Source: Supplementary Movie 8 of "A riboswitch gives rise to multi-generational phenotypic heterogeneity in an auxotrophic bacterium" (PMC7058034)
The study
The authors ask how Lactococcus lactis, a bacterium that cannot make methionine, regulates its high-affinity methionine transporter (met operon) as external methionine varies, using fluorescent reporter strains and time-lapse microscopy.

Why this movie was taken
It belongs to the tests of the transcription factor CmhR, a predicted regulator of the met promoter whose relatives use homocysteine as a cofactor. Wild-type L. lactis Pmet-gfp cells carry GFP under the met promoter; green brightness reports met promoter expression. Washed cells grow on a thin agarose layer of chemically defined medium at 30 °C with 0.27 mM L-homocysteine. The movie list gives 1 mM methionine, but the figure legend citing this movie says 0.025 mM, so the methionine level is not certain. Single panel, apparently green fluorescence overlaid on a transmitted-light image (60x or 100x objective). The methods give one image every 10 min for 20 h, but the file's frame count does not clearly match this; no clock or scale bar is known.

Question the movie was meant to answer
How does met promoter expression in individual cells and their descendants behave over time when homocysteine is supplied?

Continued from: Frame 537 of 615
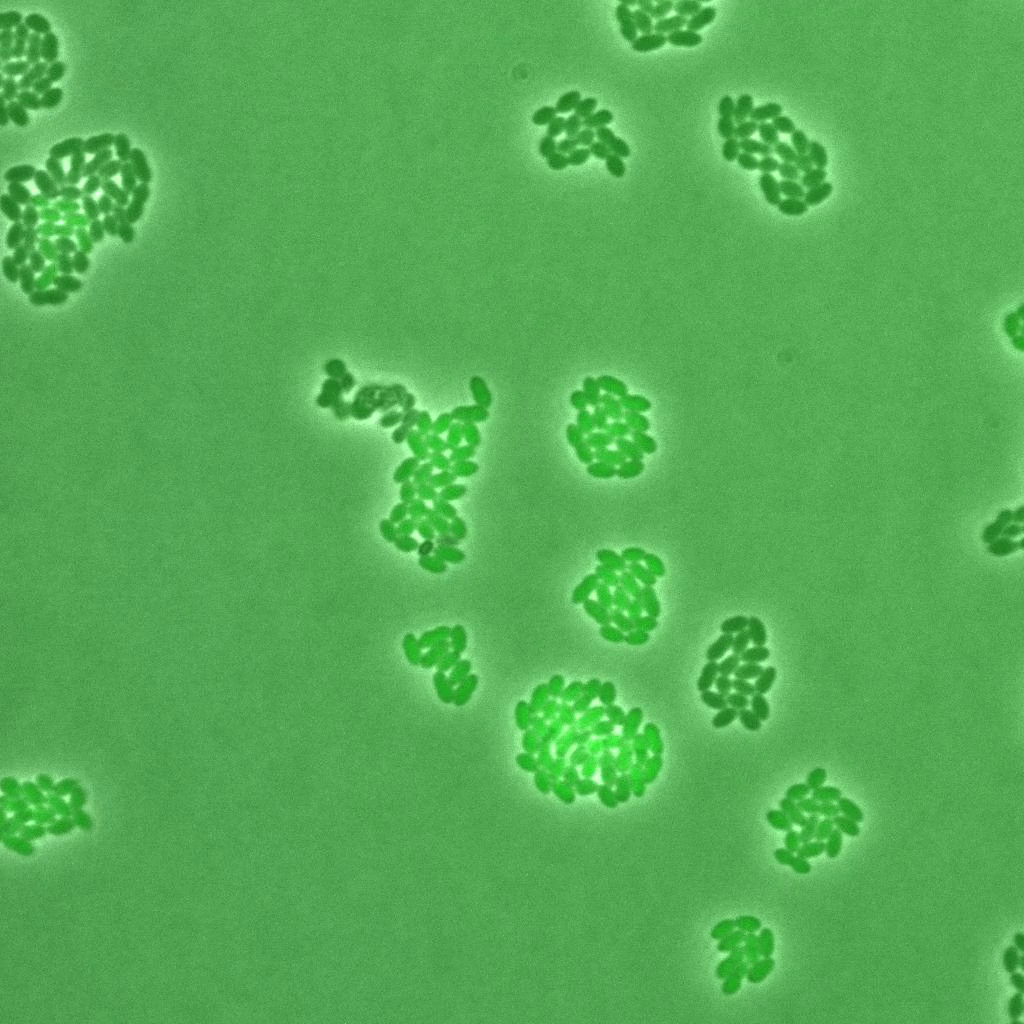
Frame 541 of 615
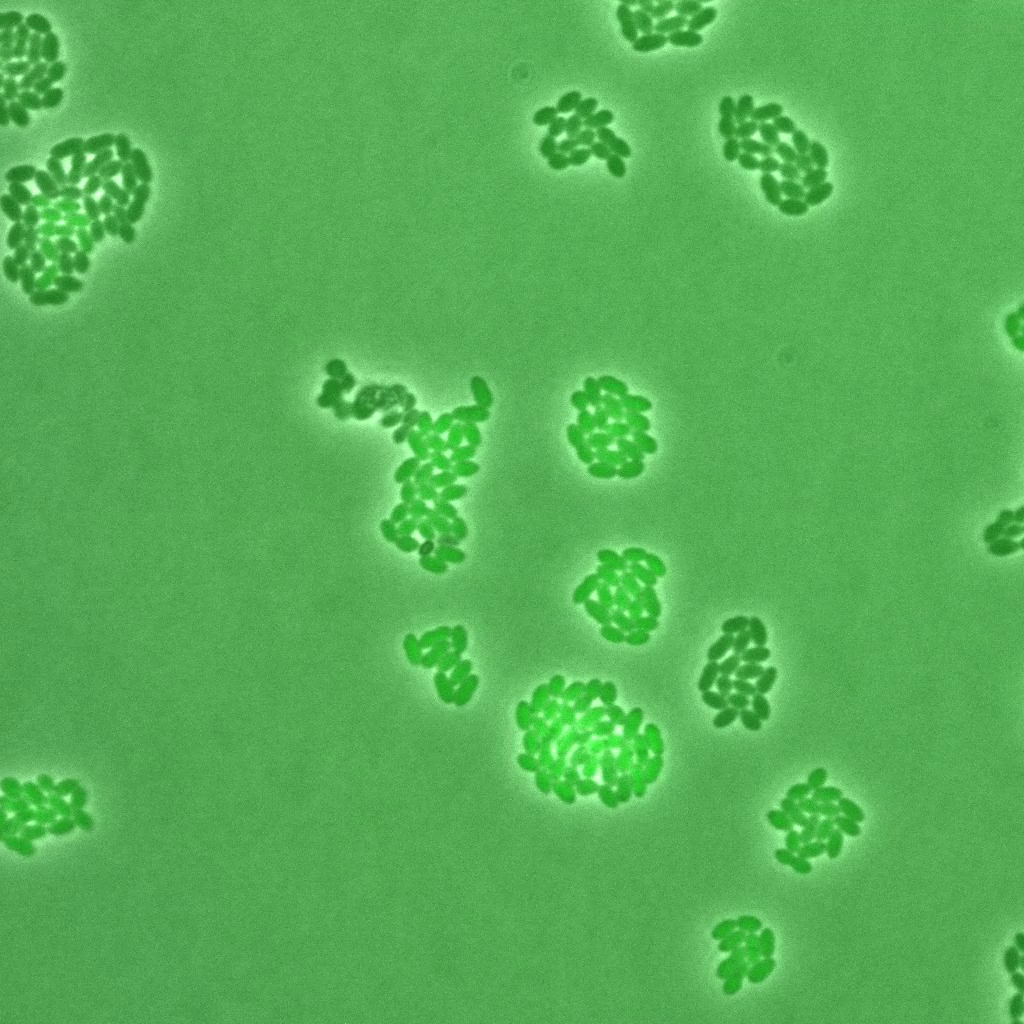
The cells did not visibly change: they stay arrested, and both bright and dark lineages keep the expression states they inherited during growth. No cell divides, empties or changes neighbours. Inside the mixed cluster the bright descendants still stand out from the dark cells around them, and the dark microcolonies stay well below the bright ones.

The field-wide offset persists at about the same level in cell-free agarose and in cells alike, so it still says nothing about Pmet. Against that steady background, bright cells gain no contrast and no dark cell rises above its neighbours, which argues against any sizeable restart of *met* expression, though a weak one could be hidden. The remaining signal is probably old, stable GFP held in intact but starved or acid-stressed cells. Their silence therefore cannot tell us whether homocysteine acts through CmhR.

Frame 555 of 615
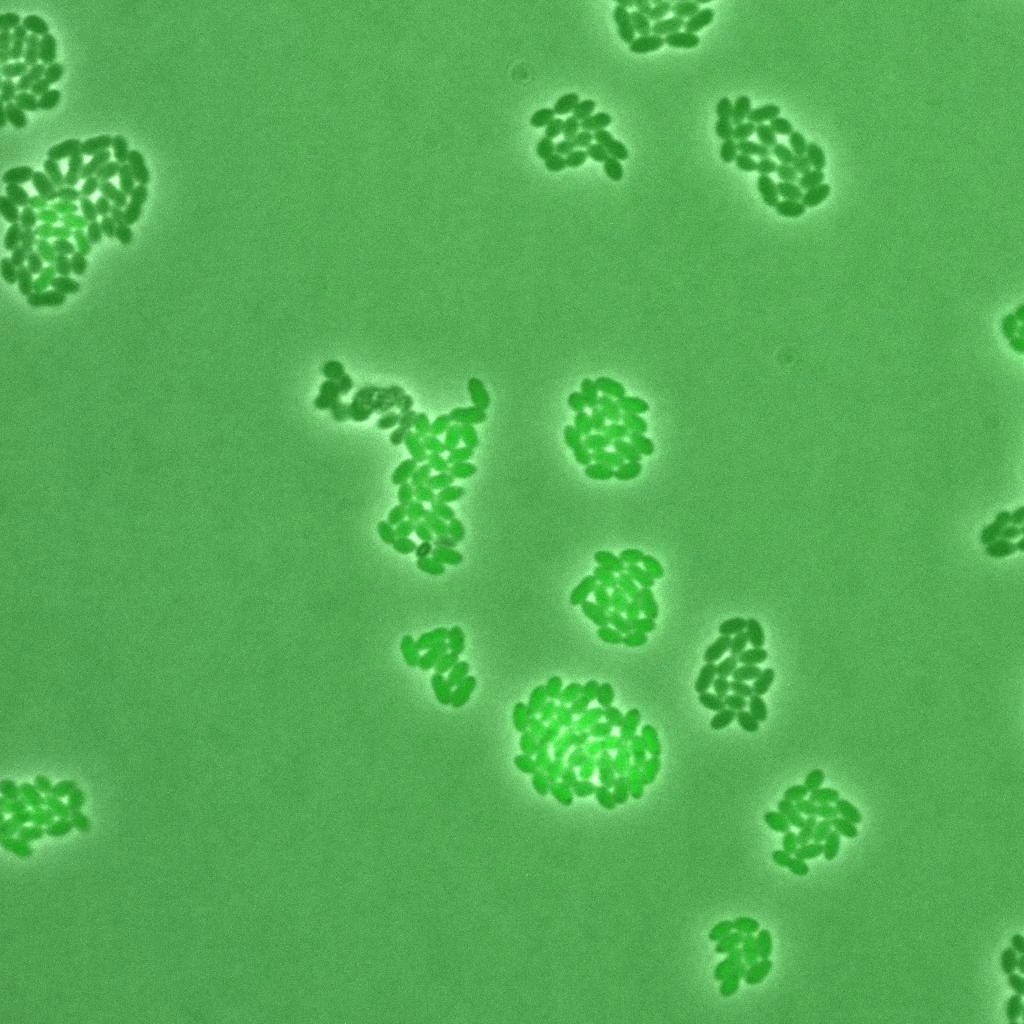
The cells show no visible change: they remain arrested, with no sign that *met* expression has resumed. Every microcolony keeps its cell number and packing, and the slight shift is shared across the field. The ghost and the condensed body persist, and no neighbouring cell empties.

The raised background has now stayed nearly level, so this stretch compares cells better than the abrupt jumps did. Against it, the bright lineages gain nothing and, if anything, lose a little contrast in the large two-intensity colony and the mixed cluster. That fits slow loss of an old, stable GFP pool, probably by bleaching or quenching, with little or no replacement. Dark cells touching bright ones in the mixed cluster stay dark, so the inherited pattern outlasts growth. Because these cells may be too starved or acid-stressed to make protein, their silence still does not test whether homocysteine acts through CmhR.

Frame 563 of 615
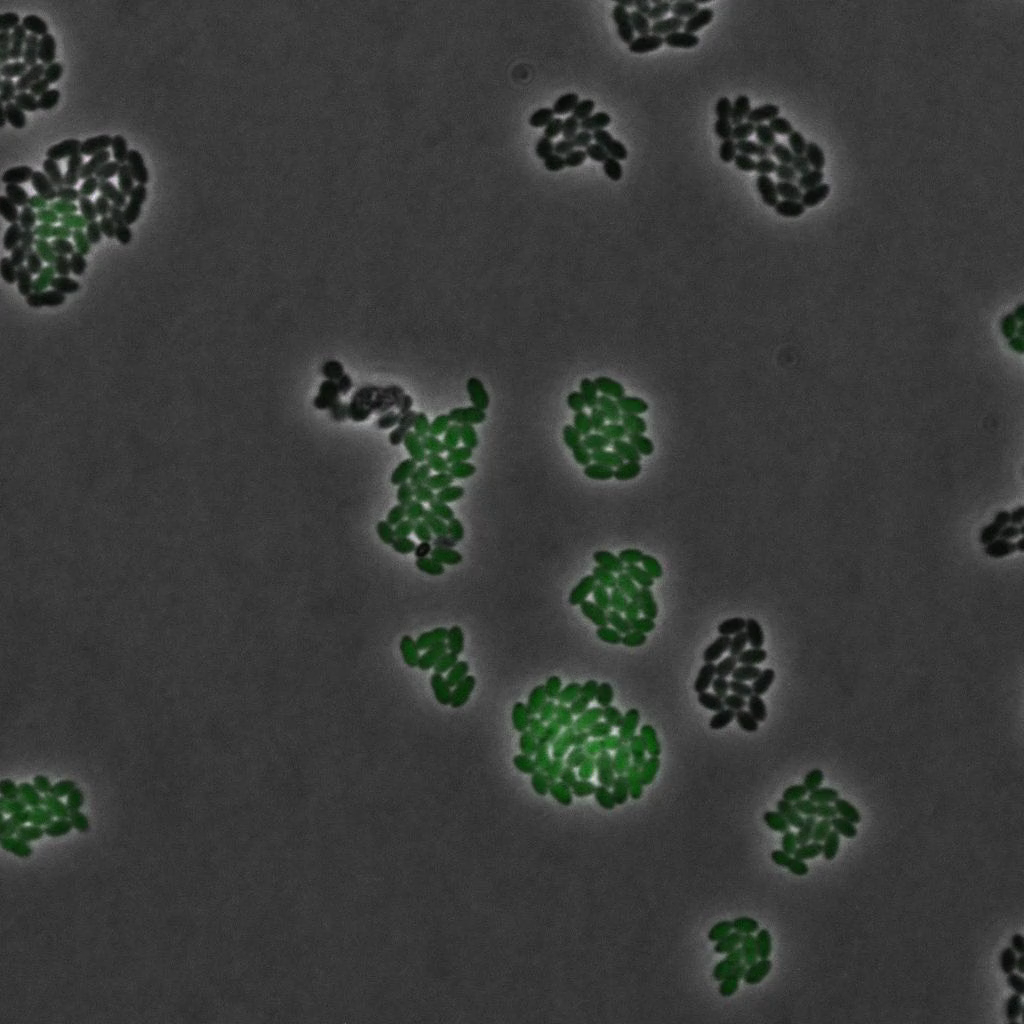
The cells remain arrested, and with the field-wide offset gone again, no late *met* activation is revealed beneath it. The added signal eases slightly, then disappears at once from agarose, dark lineages, the ghost and the condensed body, whereas GFP stays inside the bright cells. Cells could not clear a stable protein that abruptly, and leakage would have emptied them, so the second brightening, like the first, came from outside the cells.

This clear view settles what the offset could have hidden. Dark lineages show no visible GFP, even those packed around the bright descendants in the mixed cluster, so they built up no detectable GFP during that stretch. The large two-intensity colony is still the brightest, and no cell has divided or newly emptied. The bright cells probably still hold old GFP behind intact membranes. That preserves the pattern inherited during growth, but says nothing new about homocysteine or CmhR.

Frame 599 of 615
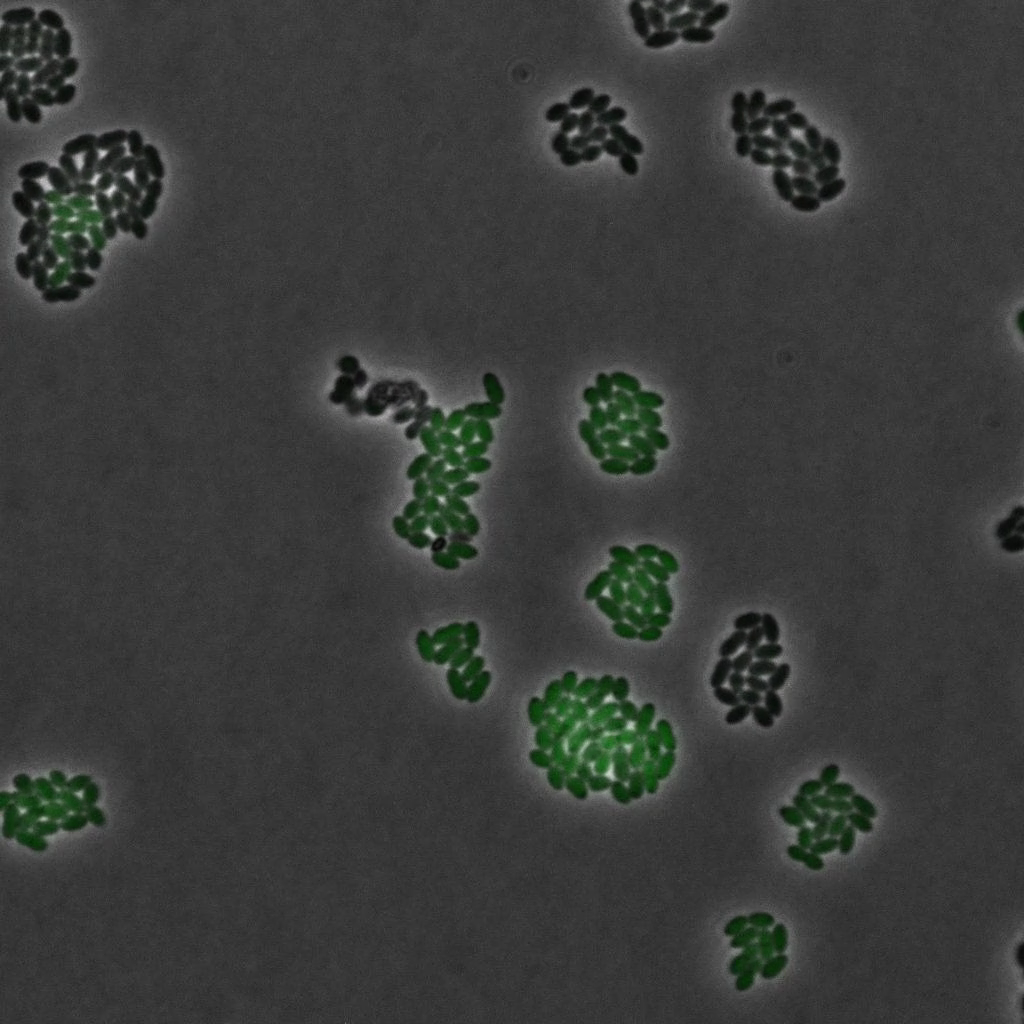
The cells remain arrested, and neither expression state changes. No cell divides, empties or lights up, and the whole field drifts together without any cell changing neighbours. The background stays low throughout, so this stretch can be compared directly with the last clear one. The bright lineages hold nearly all their GFP, losing at most a trace, as expected of a stable protein kept in intact cells with little or no new *met* expression.

The mixed cluster still holds bright descendants among dark neighbours, so the pattern laid down during growth has outlasted growth itself. The ghost and the condensed body persist without further deaths beside them.

What the movie shows about homocysteine still comes from the growth phase: it did not switch on dark lineages, while bright ones kept expressing. Without a homocysteine-free comparison here, whether it acted through CmhR to sustain the bright lineages, or to set how many cells were bright, stays open.

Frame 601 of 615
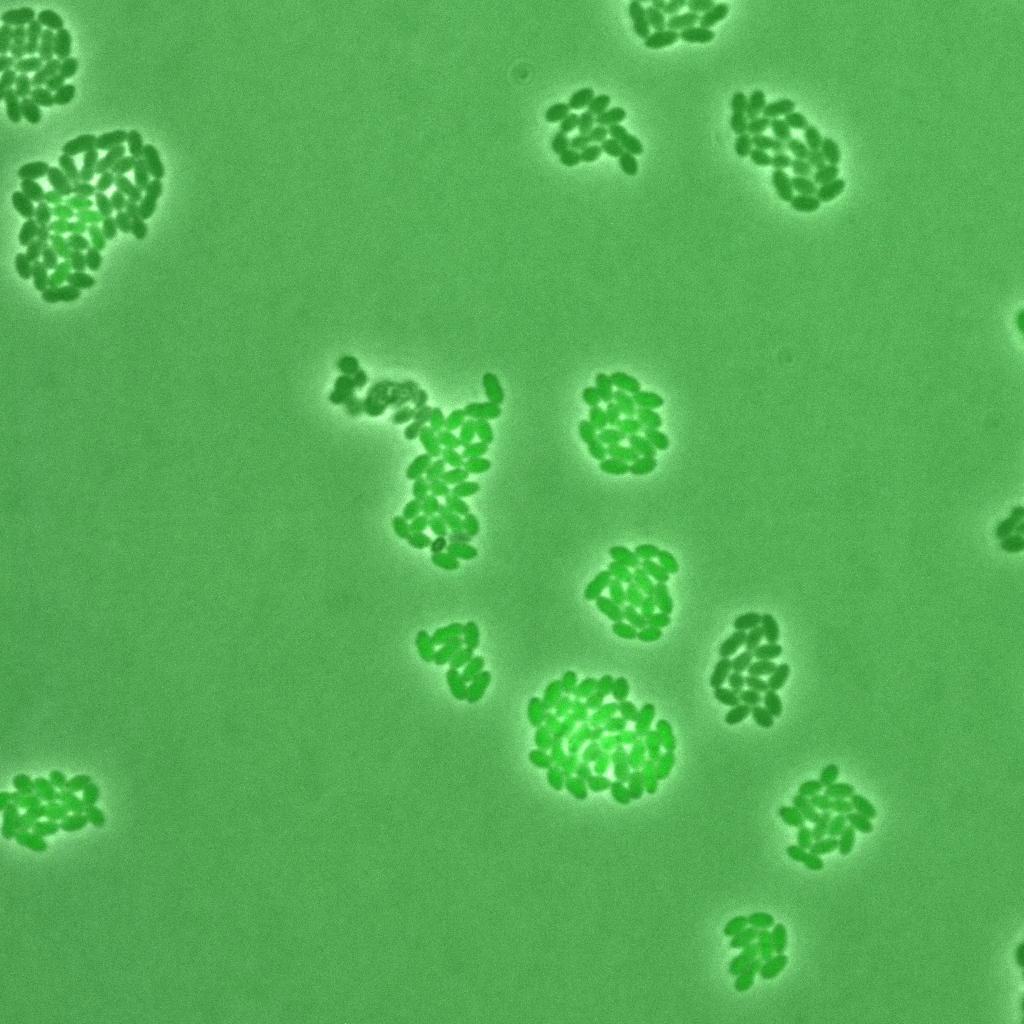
The cells did not visibly change: they remain arrested, each lineage keeps its expression state, and the *met* promoter has not visibly restarted. A third field-wide jump in signal lifts cell-free agarose, dark lineages, the ghost and the condensed dead body along with the bright cells. It adds about as much to agarose as to any cell and also brightens the transmitted-light layer, which GFP synthesis could not do; a body without living cytoplasm could not make any. This supports the recurring outside source, such as stray light, over any pulsing of Pmet.

Relative differences still carry the biology. Bright descendants stand out from the dark cells packed around them in the mixed cluster, and the large two-intensity colony remains the brightest. No cell divides, newly empties or converts, so old GFP probably still marks the states inherited during growth. A weak change could be hidden, and homocysteine's action through CmhR gets no new test.

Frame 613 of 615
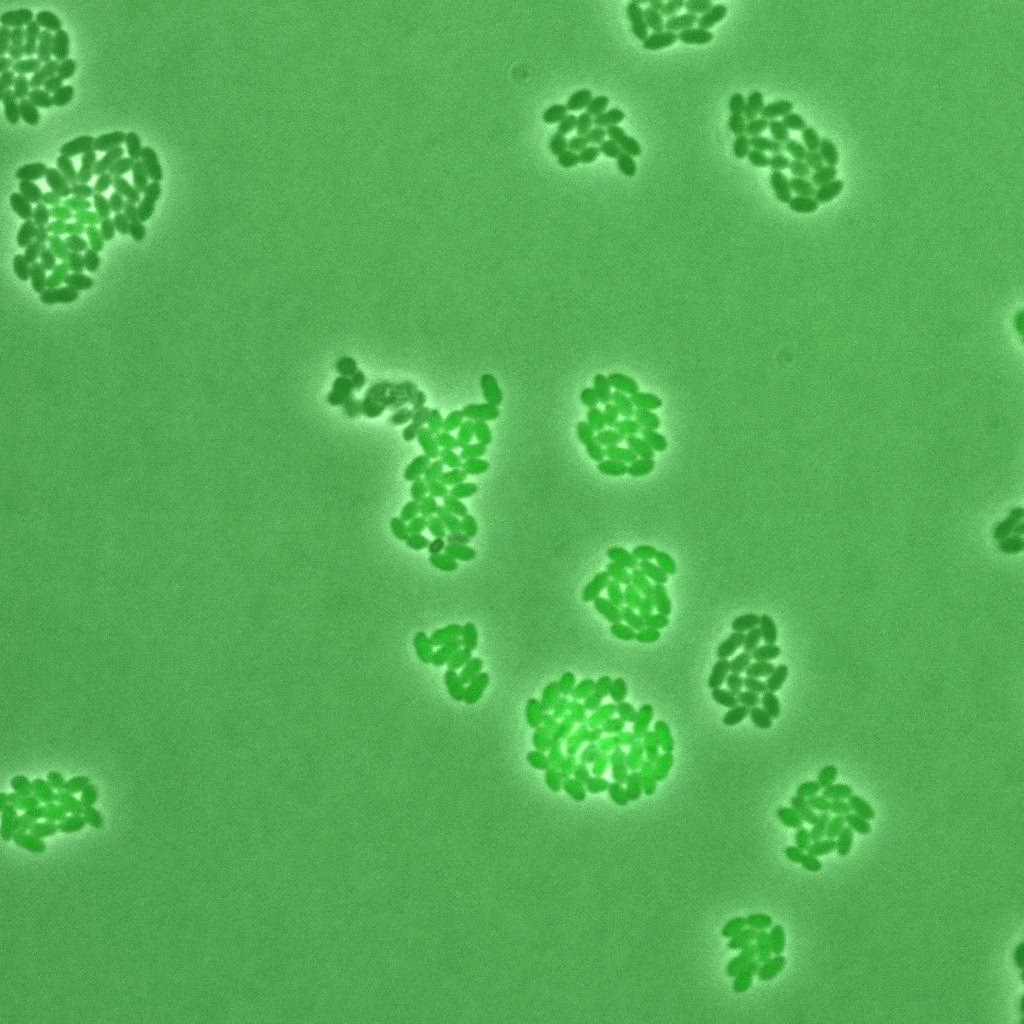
The cells did not visibly change: they remain arrested, and each lineage ends the movie in the expression state it inherited during growth. No cell divides, empties or changes neighbours, and the ghost and the condensed dead body persist. The raised background stays level, and against it no bright colony gains contrast and no dark lineage lights up, which argues against any sizeable late restart of the *met* promoter, though a weak one could be hidden. What remains is probably old, stable GFP held in intact but starved or acid-stressed cells.

The mixed cluster still keeps bright descendants among dark cells, so the split reflects heritable cell state, epigenetic or genetic, more than local nutrients. While cells were growing, supplied homocysteine did not convert dark lineages, and bright ones kept expressing. Whether it acts through CmhR to sustain bright lineages, or to set how many cells are bright, needs a homocysteine-free comparison.

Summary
*L. lactis* must import methionine, and Pmet-GFP reports expression of its high-affinity transporter. The movie has no reliable clock, so times are frame numbers; the file holds 172 distinct images, each shown for three or four frames. At frame 1 the population was already split into bright and dark cells. During growth, to about frame 161, both kinds divided about three times, with area rising four- to eightfold, and passed on their state. By frame 81 bright lineages had lost only 10–25% of their GFP where growth alone would have halved it or more. They then held or raised it to about frames 131–147, so they were probably still transcribing Pmet. Dark lineages grew as well without lighting up, although their faint signal dipped and recovered in parallel.

Growth stopped at about frame 161, just as GFP began to fall. All colonies, bright and dark, then lost signal in nearly the same proportion, fast at first and slowly after about frame 281. That change of pace is unlike bleaching at a constant rate and fits acid quenching followed by slow bleaching, although reduced Pmet activity could contribute. Field-wide brightening around frames 509–515, 537–561 and from 601 also lifted empty agarose, dead bodies and the transmitted-light layer, and appears at the same image numbers in Supplementary Movie 7, so it is stray light rather than expression. The inherited pattern lasted to frame 613.

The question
The movie answers the descriptive question fairly clearly for the growth phase, but answers the role of homocysteine and CmhR only partly. With homocysteine supplied, Pmet remained split between bright and dark lineages, and no normal lineage visibly switched (frames 1, 81, 109, 131 and 161). The mixed cluster is the best evidence, because bright and dark descendants shared nearly the same environment yet stayed distinct. Homocysteine was therefore not sufficient to turn on dark cells over these few generations. The homocysteine-free movies help, with the caution that their display scales may differ. At 0.025 mM methionine (Movie 2) bright and dark lineages also grow side by side, so the split does not need added homocysteine. At 1 mM (Movie 3) the signal is weak and nearly absent by the end. If this movie's methionine is really 1 mM, its bright lineages would suggest that homocysteine raises or sustains expression; if it is 0.025 mM, they need no such effect. Settling this needs a certain methionine level, equal imaging settings and a *cmhR* mutant. Frames after about 161 mostly show retained GFP.

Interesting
First, bright families kept different intensities, including two within the brightest colony, although their contrast narrowed later. This could mean graded memory rather than a simple on/off switch. I am moderately confident, given display saturation and light from neighbours. Unsaturated single-cell tracking could measure mother–daughter correlations, and sorting, regrowing and sequencing bright and dark cells would separate epigenetic from genetic causes.

Second, bright and dark colonies grew comparably and stalled together at about frame 161 despite different sizes, and the GFP fade began with that stall. In Movie 7 growth continues longer and the fade starts about a dozen images later, so the fade follows the culture's growth rather than the lamp. GFP also fades after growth stops in Movie 2, so homocysteine is not required. This suggests a shared limit, such as nutrient exhaustion or acid, and that dark cells obtain enough methionine, perhaps by another transporter. The arrest is clear but its cause is a guess. Adding methionine, buffer or sugar separately, a pH-insensitive reporter, and deleting *met*, would test it.

Third, near one end of a bright colony, one cell became a pale ghost near frame 180, and a neighbour shrank in place into a condensed body near frame 286, each between one image and the next. They are probably two distinct deaths, perhaps autolysis or prophage activity. I am fairly confident that both were cell deaths, because Movie 7 shows many similar condensed cells, but the causes are guesses. Membrane dyes and autolysin or prophage mutants would help.

